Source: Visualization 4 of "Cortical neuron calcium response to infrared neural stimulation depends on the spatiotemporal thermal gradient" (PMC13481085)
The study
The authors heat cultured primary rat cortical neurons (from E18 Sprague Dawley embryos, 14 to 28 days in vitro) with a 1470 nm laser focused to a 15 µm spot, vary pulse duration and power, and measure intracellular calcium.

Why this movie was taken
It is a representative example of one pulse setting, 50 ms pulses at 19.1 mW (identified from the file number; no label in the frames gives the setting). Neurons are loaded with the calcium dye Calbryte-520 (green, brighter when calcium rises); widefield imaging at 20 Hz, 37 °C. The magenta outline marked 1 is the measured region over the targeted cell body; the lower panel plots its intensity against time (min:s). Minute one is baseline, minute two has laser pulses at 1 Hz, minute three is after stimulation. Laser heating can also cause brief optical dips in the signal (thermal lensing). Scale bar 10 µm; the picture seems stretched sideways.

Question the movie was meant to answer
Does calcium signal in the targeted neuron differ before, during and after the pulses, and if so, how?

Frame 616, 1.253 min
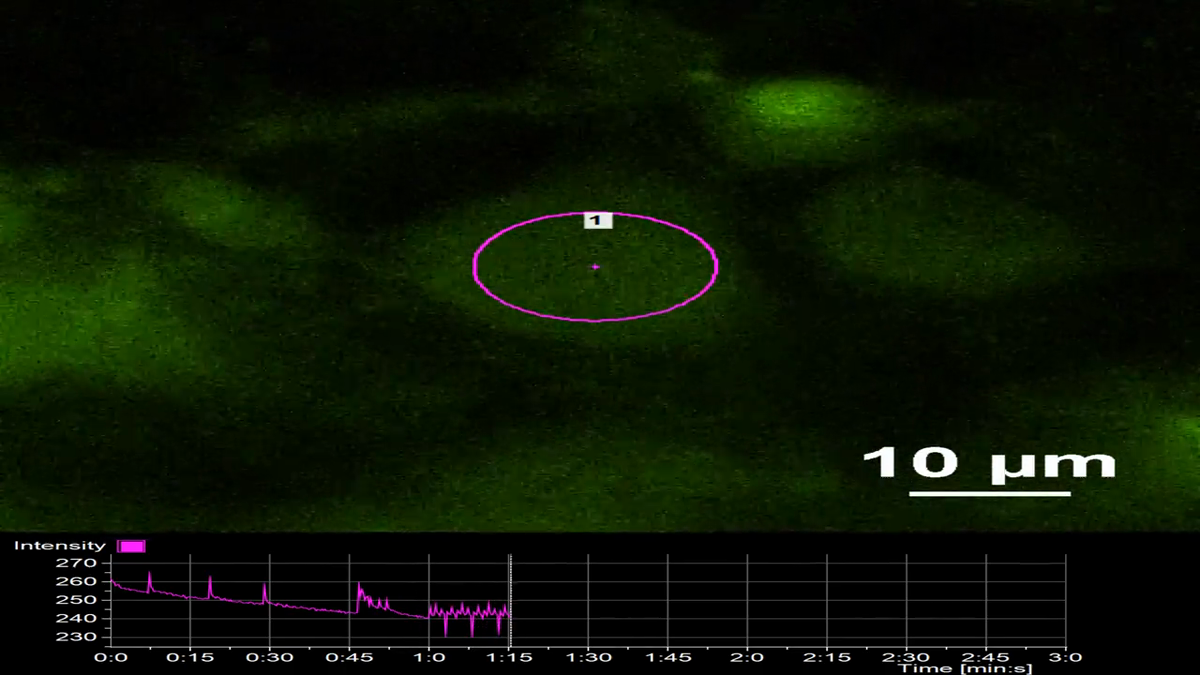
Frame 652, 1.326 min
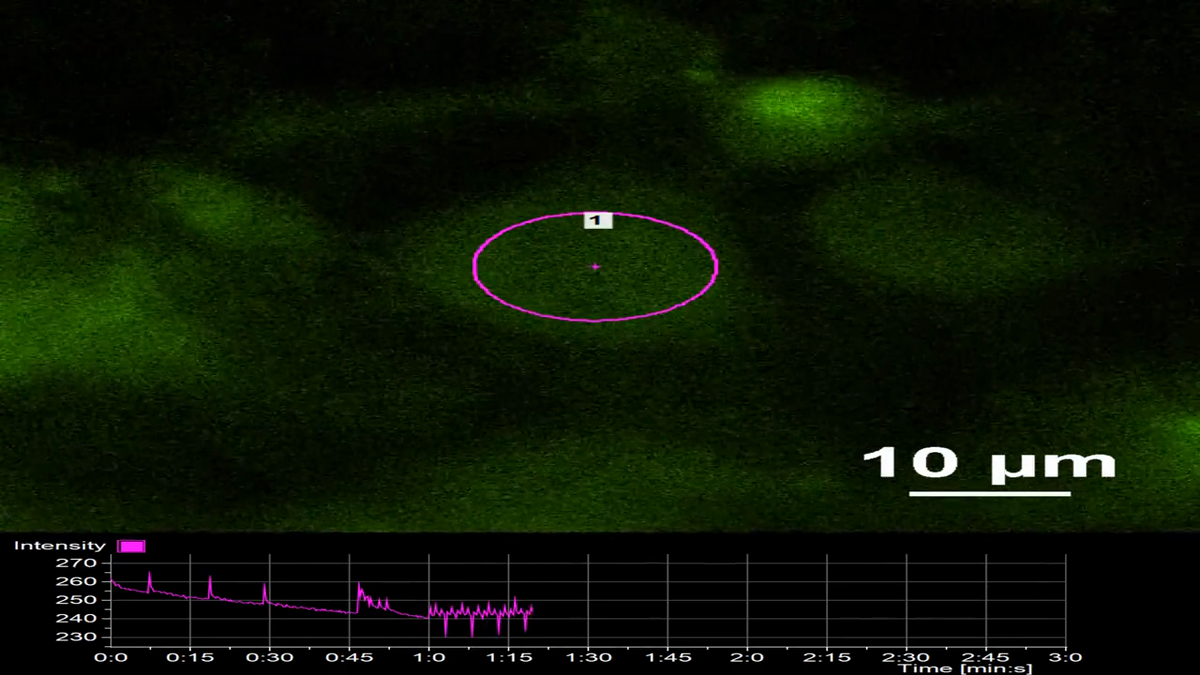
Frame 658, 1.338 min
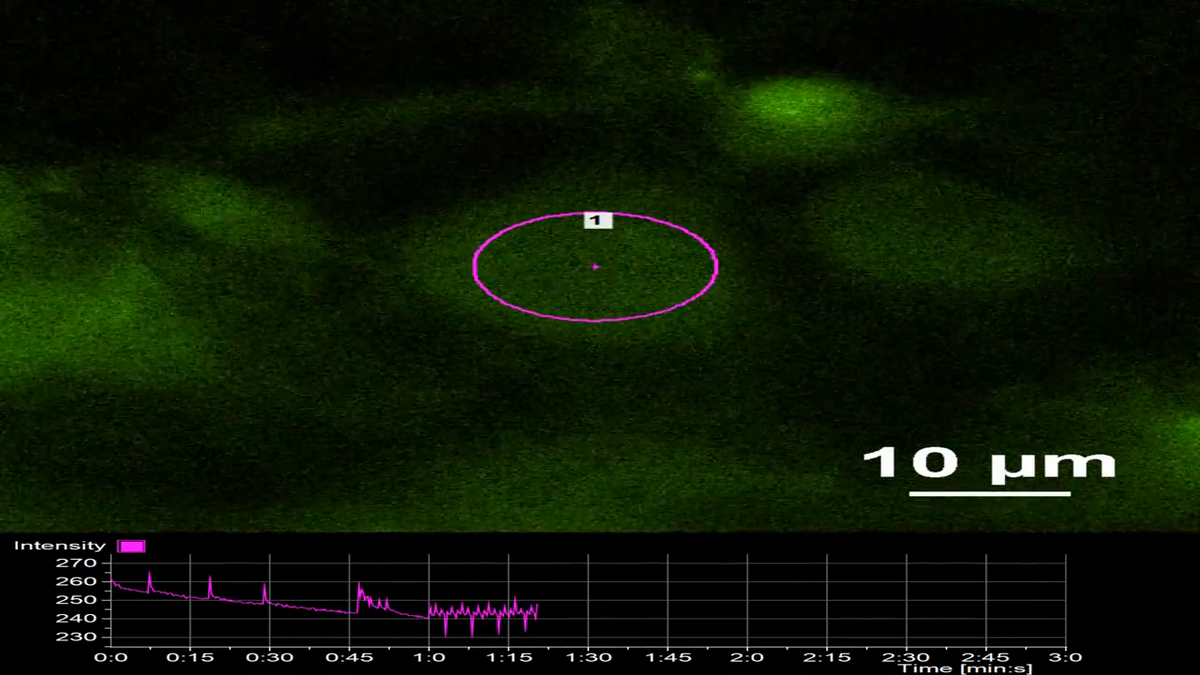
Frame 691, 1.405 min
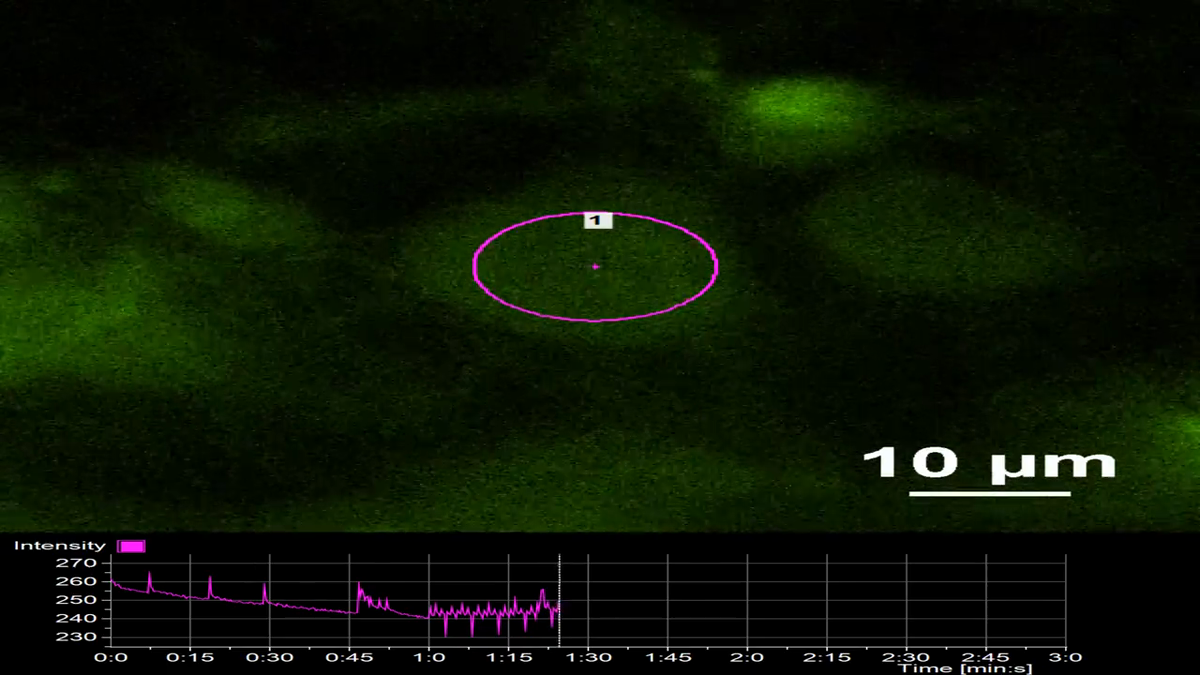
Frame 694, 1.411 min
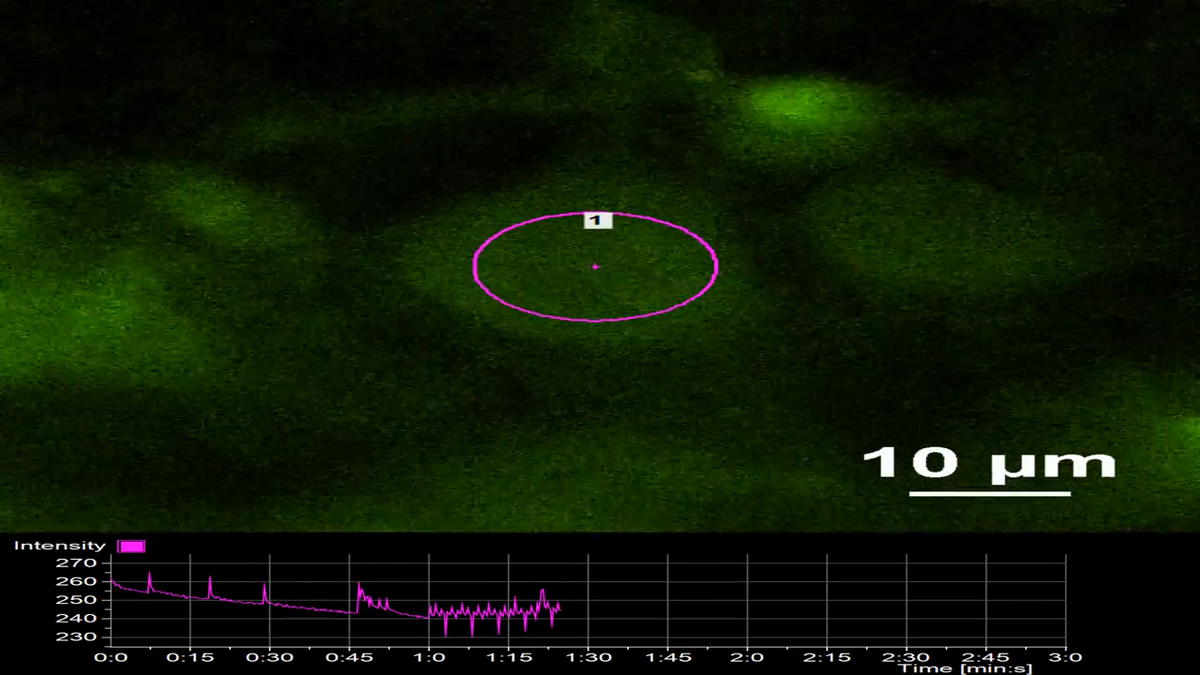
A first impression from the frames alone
Signal decline pauses across the field during pulses, and the offset outlasts the train. Frames: the target falls to about 240 by 1:00, holds at 242 to 245 through the pulse minute, is still near 240 to 242 at 2:06 to 2:10, then falls to about 232 by 2:30. The large neighbour also stops declining and later resumes. Arithmetic: the late-baseline slope of about 0.26 per second, if it had continued, would have taken the signal to roughly 224 by 2:00. The trace reaches that level only near 3:00, almost as if bleaching had paused for a minute. Inference: if bleaching continued, something offset it and left over tens of seconds, slower than the 1 s burst clearance and much slower than local cooling should be. Candidates are raised calcium across the network (bursts near 2:00 to 2:10 may prolong it), slow calcium in out-of-focus glia or neurites, slow warming or refocusing of the dish, stray light from the target, or naturally slowing bleaching. A load confined to the target does not explain the neighbour.

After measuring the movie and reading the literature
Dimming pauses across the field during laser pulses
While one neuron is pulsed with a tiny infrared spot, the slow dimming of the calcium-dye picture nearly stops in almost the whole field and restarts when pulsing ends; much of this lies in a broad out-of-focus glow, and its cause is untested.

The decisive test, a sham or calcium-insensitive recording with the same three-minute protocol, is not available. What follows separates a well-measured pattern from an untested cause.

The first reader saw the targeted neuron stop dimming during the laser minute, and a neighbour with it. The pixels confirm this. The printed trace falls from 252.6 to 241.4 in baseline, sits at 243-245 during pulses and reaches 227 by about 2:50. In 72 of 72 overlay-free blocks the decline is slower during pulses than before and after (median -7.7, -0.6, -6.7 grey levels per minute). A free search puts the breaks near 60 and 115 s. Bleaching that merely slows cannot speed up again.

The effect is field-wide and nearly flat to 60 um, and appears in 5 of 5 cell-poor annuli. There is a change of slope, with almost no step, so a pilot beam or lamp simply switching on is a poor fit. Subtracting haze five ways leaves a target pause in 5 of 5 and none in the bright left cell; the large neighbour keeps a reduced pause in 4 of 5, and the bright upper cell in 2 of 5. Much of the neighbour's pause is therefore shared glow, but how much depends on the correction. Only one region securely shows bleaching going on.

Is the glow calcium? It flashes with spontaneous bursts, so it holds responsive dye. Against this, the plateau map follows the burst map only weakly in this movie and not in the 5 ms movie. In the other two movies the kink instead tracks the local rate of decline, as a real change in bleaching rate would. The 0.5 ms movie slows clearly with about 38 times less mean laser power; the 5 ms movie slows by local slopes but is no better than plain bleaching by model fit. BAPTA cells are also flat in the stimulus minute, though their bleaching rate is unknown.

I favour slow out-of-focus calcium at 45%, with acquisition or additive drift at 25% and a true bleaching pause at 12%. The reader's inference that something offset bleaching is reasonable, not proved; that the target alone cannot explain it is supported.

The paper reports slow, lasting calcium rises in targeted cells, shows no neighbours or background, and describes no bleaching correction. Spread of astrocyte calcium beyond an infrared beam is known (PMC11437012). In practice, this target's baseline shift includes a local-annulus kink (5.6 grey/min) about as large as its own excess (5.8; computed), so background subtraction and matched shams matter.

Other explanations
1. Uniform additive optical or camera drift, or a change in acquisition tied to the three phases: 25%. For: nearly uniform kink, present at 0.5 ms, flat BAPTA traces. Against: no step at 60 or 120 s, excess at the target. The Methods do not describe any such change.
2. Bleaching really paused (less excitation): 12%. For: in the 0.5 and 5 ms movies the kink tracks the local decline (r 0.68, 0.79), as a rate change predicts; a rate pause fits the 0.5 ms far field as well as an offset (rms 0.0043 v 0.0040); three or four of five cells can still slow after correction. Against: in main the bright left cell never pauses (0/5), and an offset fits the far field better (rms 0.0137 v 0.0313, two more parameters).
3. Slow warming or thermal lensing: 5%. Mean powers from the stated settings are 0.96, 0.18, 0.025 mW (50, 5, 0.5 ms); suppression does not follow that order (rate ratios 0.11, 0.66, 0.43). Modelled local heat falls within about 100 ms (Fig. 2C).
4. Focus or drift: 5%. Sharpness index about 3.3-3.4 from 50 to 120 s, but it rises to 4.4 and the image moves 1-2 px afterwards, so drift may feed the late fall.
5. Light from the target alone: 5%. Kink stays near 5.5 at 32-60 um. In the 0.5 ms movie the target brightens strongly and could contribute.
6. Unknown: 3%.
Naturally slowing bleaching alone cannot speed up again after 120 s as in 72/72 blocks.

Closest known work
Nearest: PMC11437012 (opened, passages): infrared pulse trains raise astrocyte calcium that spreads at about 52 um/s to tissue not exposed; neurons wind up over repeated trains. Same: slow off-target calcium. Differs: spinal slice, genetic indicators, wide beam, resolved cells. Left as new: a minute-long field-wide slope change around a single 15 um target in culture, cause unproven.
PMC13481085 (source, opened): persistent basal calcium in targeted cells only.
PMC8105372 (opened, passages): in vivo cortex; slight baseline fall put down to possible bleaching; glial spread discussed.
PMC10871046 (opened, passages): says slow bleaching and thermal effects need baseline correction; ultrasound.
PMC13557455 (opened, passages): dendritic spines, thermal-lens handling; no field plateau in those passages.
PMC9393153 (opened, passages): 1475 nm on sensory neurons; calcium spreads within the cell; no heat artefact usually seen in cell-free traces at 1 Hz.

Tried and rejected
My first wording that two bright cells fade smoothly was narrowed: the upper cell depends on the haze chosen (2/5 variants pause), only the left one does not. 'Neighbour pause is largely haze' was narrowed too: 4/5 variants leave a residual. Single-exponential extrapolation of baseline (poorly constrained). Break-point search in the 5 ms movie (uninformative), and its first post-train slope (burst at about 145 s; redone). Frame-rate change between phases: main trace advance 0.6545, 0.6506, 0.6561 px per frame, no change; the other two movies gave unequal, unreliable head detection. Shifts in the other movies follow activity and were not used for focus.

